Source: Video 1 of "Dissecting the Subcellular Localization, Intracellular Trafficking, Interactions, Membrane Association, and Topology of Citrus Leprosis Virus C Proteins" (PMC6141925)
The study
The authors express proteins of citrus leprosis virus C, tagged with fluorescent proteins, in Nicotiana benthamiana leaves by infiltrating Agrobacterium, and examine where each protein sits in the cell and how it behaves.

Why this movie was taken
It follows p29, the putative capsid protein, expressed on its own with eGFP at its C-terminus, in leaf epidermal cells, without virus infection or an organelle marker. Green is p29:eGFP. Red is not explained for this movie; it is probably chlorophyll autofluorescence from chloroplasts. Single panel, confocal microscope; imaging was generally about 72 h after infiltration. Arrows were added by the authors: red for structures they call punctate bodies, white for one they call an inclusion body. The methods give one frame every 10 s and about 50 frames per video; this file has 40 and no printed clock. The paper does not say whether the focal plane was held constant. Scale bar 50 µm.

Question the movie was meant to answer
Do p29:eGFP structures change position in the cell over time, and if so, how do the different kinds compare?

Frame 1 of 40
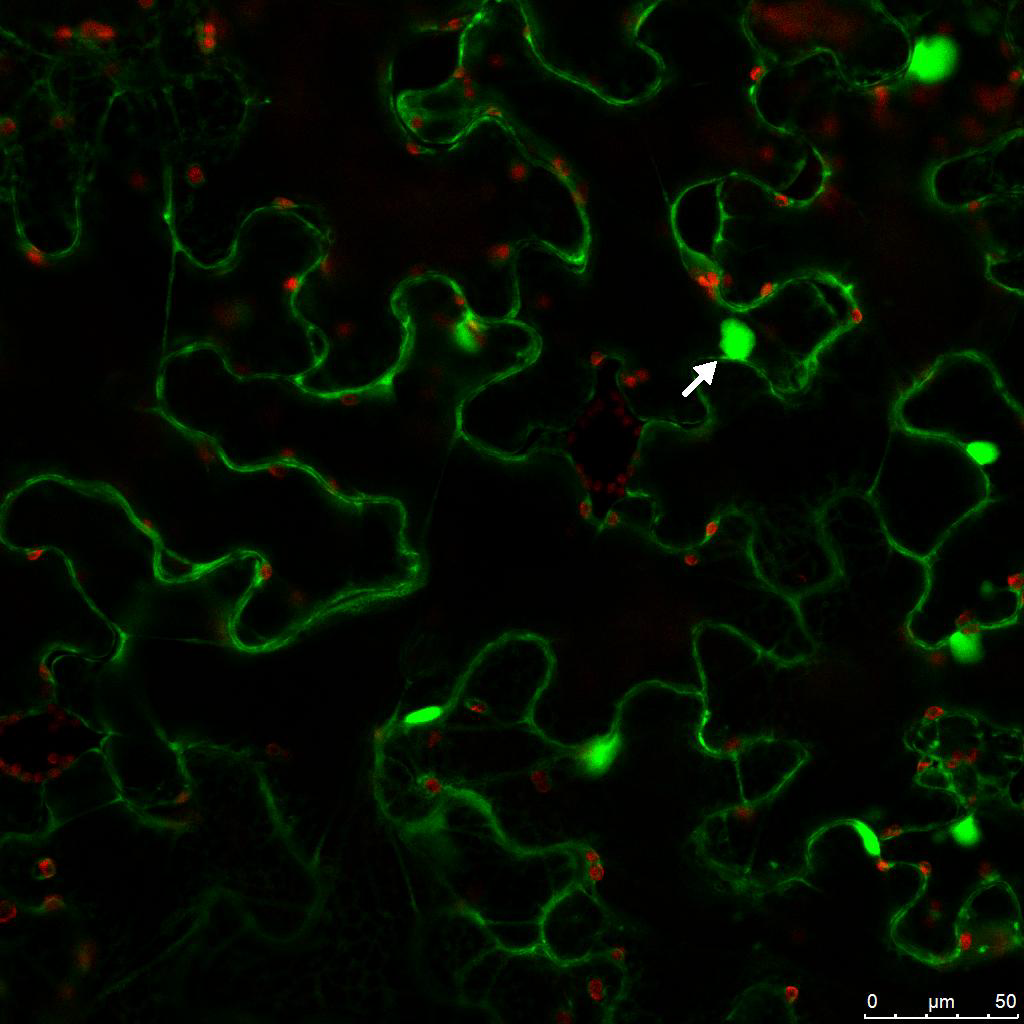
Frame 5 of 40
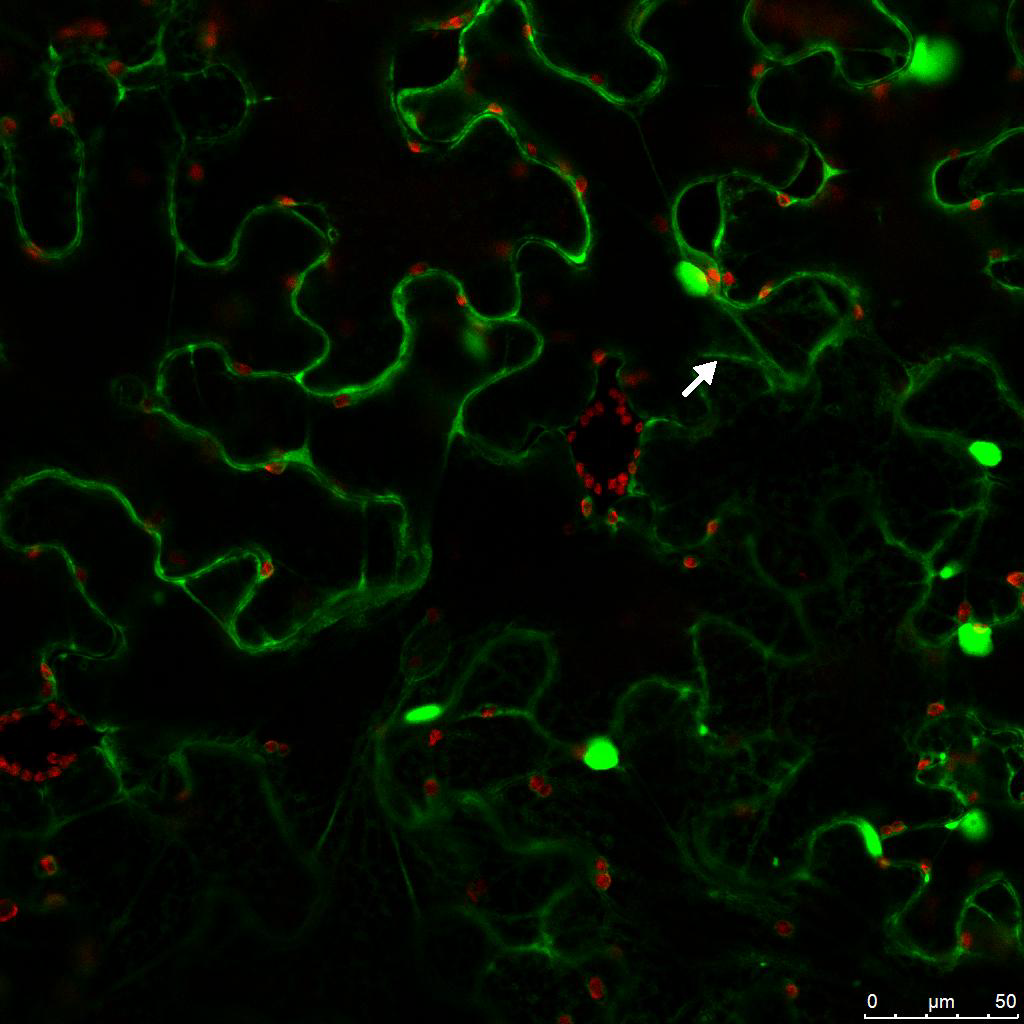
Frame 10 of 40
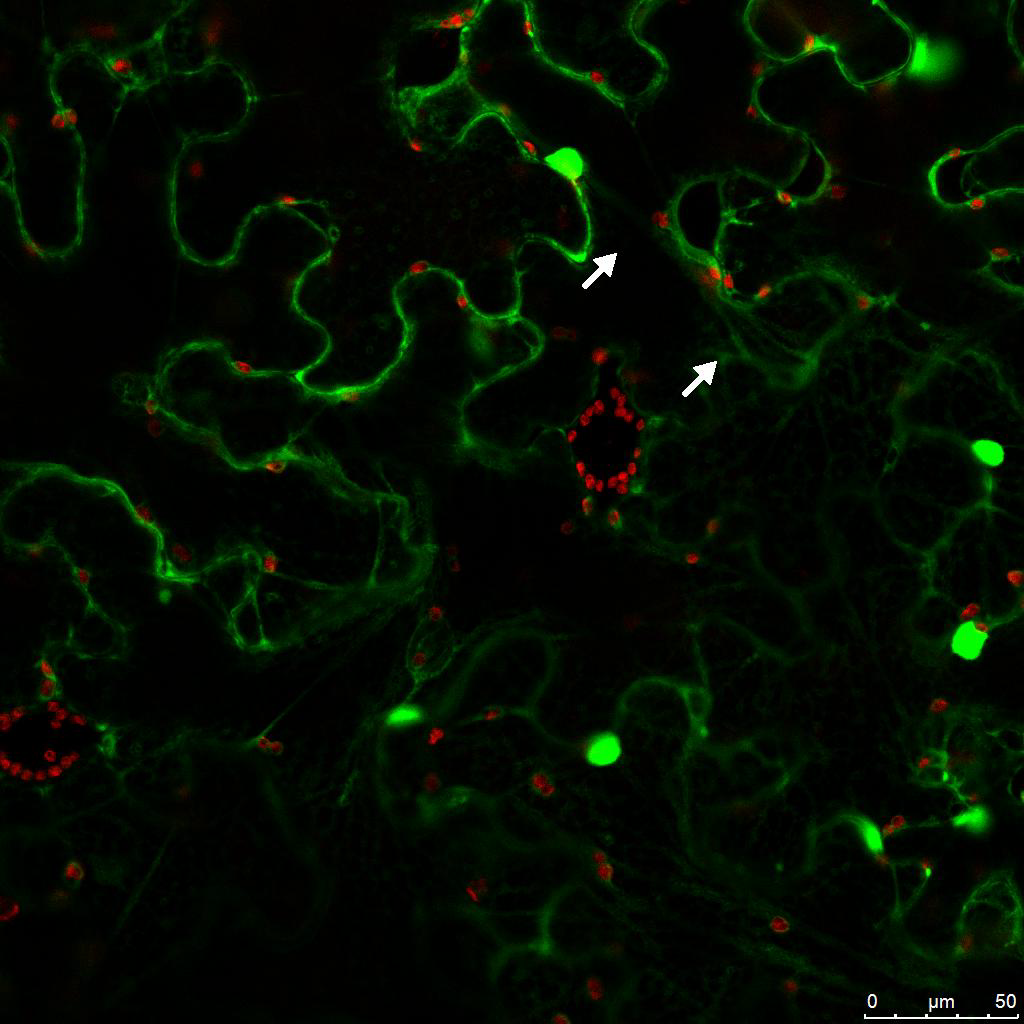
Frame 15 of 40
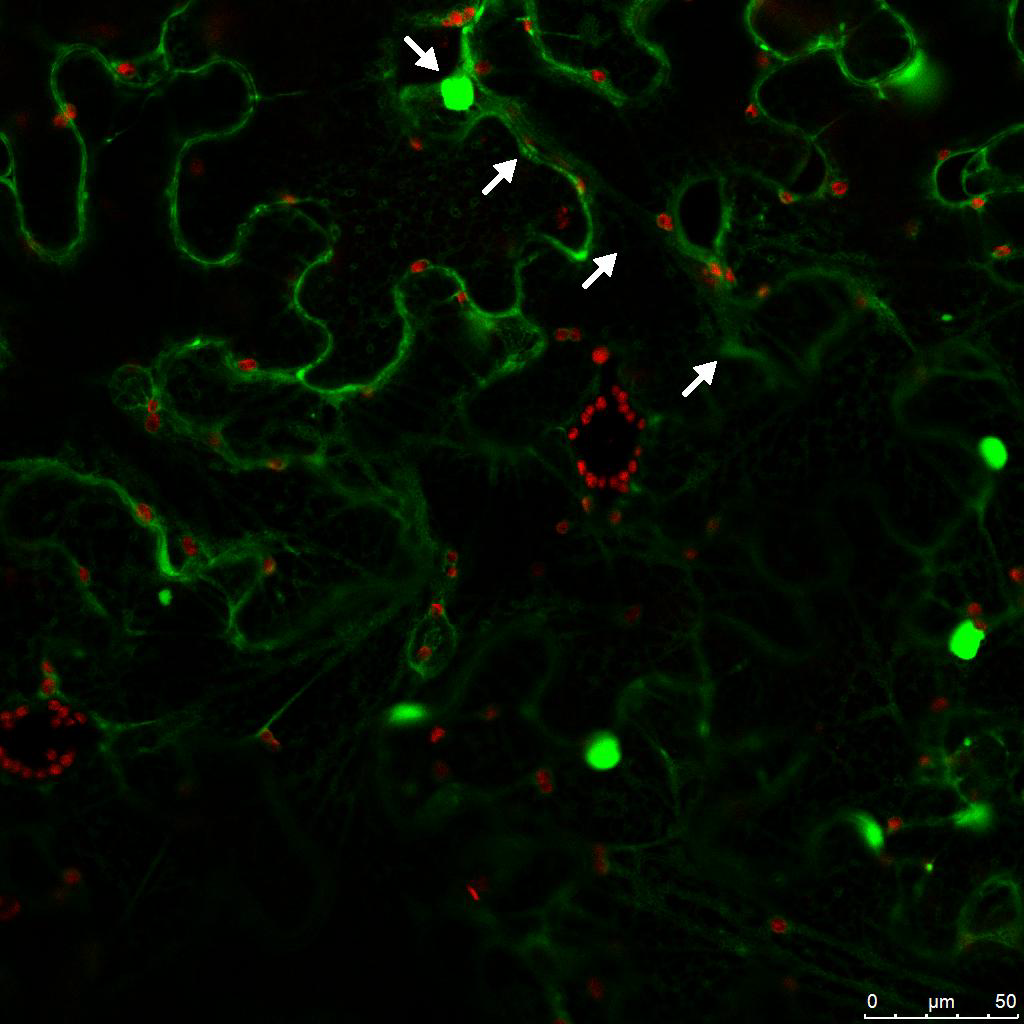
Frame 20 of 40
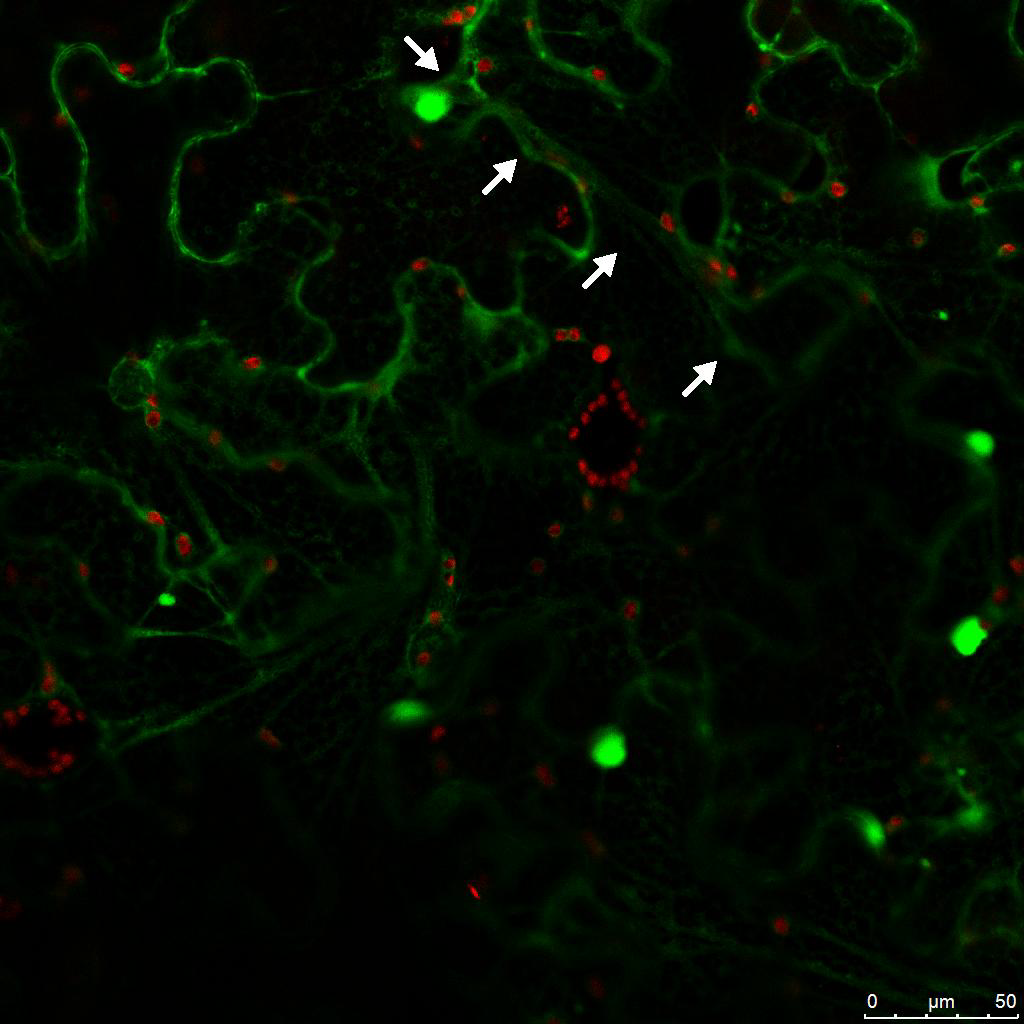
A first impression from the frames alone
Solid large body and dark-centred nucleus-like ring are not seen together in these two cells: alternative states of one organelle?. Seen: the cell with the dark-centred ring shows small p29 bodies but no obvious large solid one, while no separate dark-centred ring is evident in the cell with the travelling body. Inference: the solid bodies could be p29-filled or p29-coated nuclei in some cells, so a rim-type nucleus in one cell does not exclude nuclear identity in another. Equally, the missing partner may lie outside the optical section. This challenges the earlier inference that solid bodies are less likely to be nuclei.

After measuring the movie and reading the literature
Bright viral-protein lumps: inclusions or nuclei, unsettled
In one movie of leaf cells making a citrus virus coat protein, neither of the two dark-centred, nucleus-like rings shares a cell for certain with a large bright lump, but one ring's cell probably does hold an out-of-focus one, so the movie does not support reading ring and lump as two states of the nucleus.

The deciding test, a z-stack with a DNA marker, does not exist for this movie, so what the solid bodies and rings are remains untested. What can be tested is whether they are ever in the same cell.

The narrow observation holds for the two cells named. The left-hand cell has a ring about 15 µm across, with a thin green rim, threads over its face, chloroplasts beside it, and only a small solid body of about 4 µm. The cell with the travelling body shows no separate ring.

A second ring was missed. It lies near (428,645) in about frames 2-26, hung on strands close to a solid spindle-shaped body. Both rings are dim inside (19-54) while solid bodies read 229-253 and are largely clipped. In frame 1 this ring's cell appears to include a lobe with a large, out-of-focus bright mass. So ring and large body probably share 1 of 2 ring cells, but certainly share 0 of 2. The margin is small: the lobe joins at 11-14, while points outside join at 15 or more. Two focused bodies lie on the walls around this cell, and I could not tell which side they are on. If both lie in one cell below, that cell would have two large bodies, but the tracing also splits that lower cell as strongly as a wall in frames 2-3. The argument further assumes that a faint line through the ring is a strand, not a wall.

Other evidence leans towards inclusions. Solid bodies span about 4-12 µm; Movie S3 shows graded bodies that the authors say merge; the N-terminal fusion makes irregular clusters; the authors report from z-stacks that only p15 is intranuclear. Against this, many bodies have nuclear size, shape and chloroplast contact, and clipping would hide a nucleolus.

Focus drifts unevenly across the field, so a nucleus or body outside the slice would be missed. I infer that this sampling explains the non-coincidence; it was not shown. I put inclusions at about 65%, and leave about 20% for at least the traveller or some other bodies being nuclei.

The paper calls the bodies cytoplasmic inclusions and plots the traveller in Fig. 6a; the rings are not mentioned in the passages read. The related CiLV-C2 p29 was reported as cytoplasmic aggregates. 'Alternative states of one organelle' is not supported here, nor strictly excluded.

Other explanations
1. All large solid bodies are p29-filled or p29-coated nuclei, rings are unfilled nuclei (first reader): about 12%. For: nuclear size, shape and position; 0 of 2 certain coincidences. Against: probable coincidence in 1 of 2 ring cells, graded sizes, authors' z-stack statement, little free-GFP-size band in the p29 lane.
2. Mixture, some bodies nuclei and others inclusions: about 15%. Nothing measured excludes it for a given body.
3. Rings are not nuclei but ER-lined bulbs or vesicles: about 8%. No DNA marker. In this paper p24, not p29, forms rimmed vesicles; chloroplasts and suspending strands favour nuclei.
4. A large body covering the nucleus of its own cell would also give 'not seen together': compatible with the best explanation, untested.
Fast movement (up to 1.7 µm/s) seems quick for a leaf nucleus from general knowledge, but I found no benchmark, so I give it little weight.

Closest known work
Nearest: PMC6141925 (source, opened): same movie; bodies called cytoplasmic inclusions, p29 said not to be intranuclear; rings not discussed in passages read. PMC7922530 (opened in part): CiLV-C2 p29 gives BiFC signal in cytoplasmic aggregates, MP can be nuclear; different virus, no time-lapse. PMC7859179 (opened in part): cilevirus MP enters the nucleolus; passages read do not place p29 alone in nuclei. PMC7672204 (opened in part): p29 interactions; nothing on filled nuclei in passages read. PMC4419519 (abstract only): another virus whose coat protein aggregates in cytoplasm and nucleus. Left as new: only the description of two p29-outlined dark rings in this movie, which is ordinary for an ER-associated protein.

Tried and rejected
Nucleolus-like hole in 5 bodies: none, inconclusive because of clipping. Circular outlines inside bodies at high gain: clipping. Flood-fill tracing: useful in frame 1, weaker in frames 2-3, and it split the lower cell as strongly as a wall. Seed 'central' sat on a wall and was discarded. First automatic track of the traveller jumped to other objects; replaced by a guided track. Labels printed 'um' in a check are pixels. Fixed-centre radial profiles of rings too smeared to use. Side of the wall for bodies 715 and 752: not resolved even at high zoom. No nuclear-speed benchmark found.

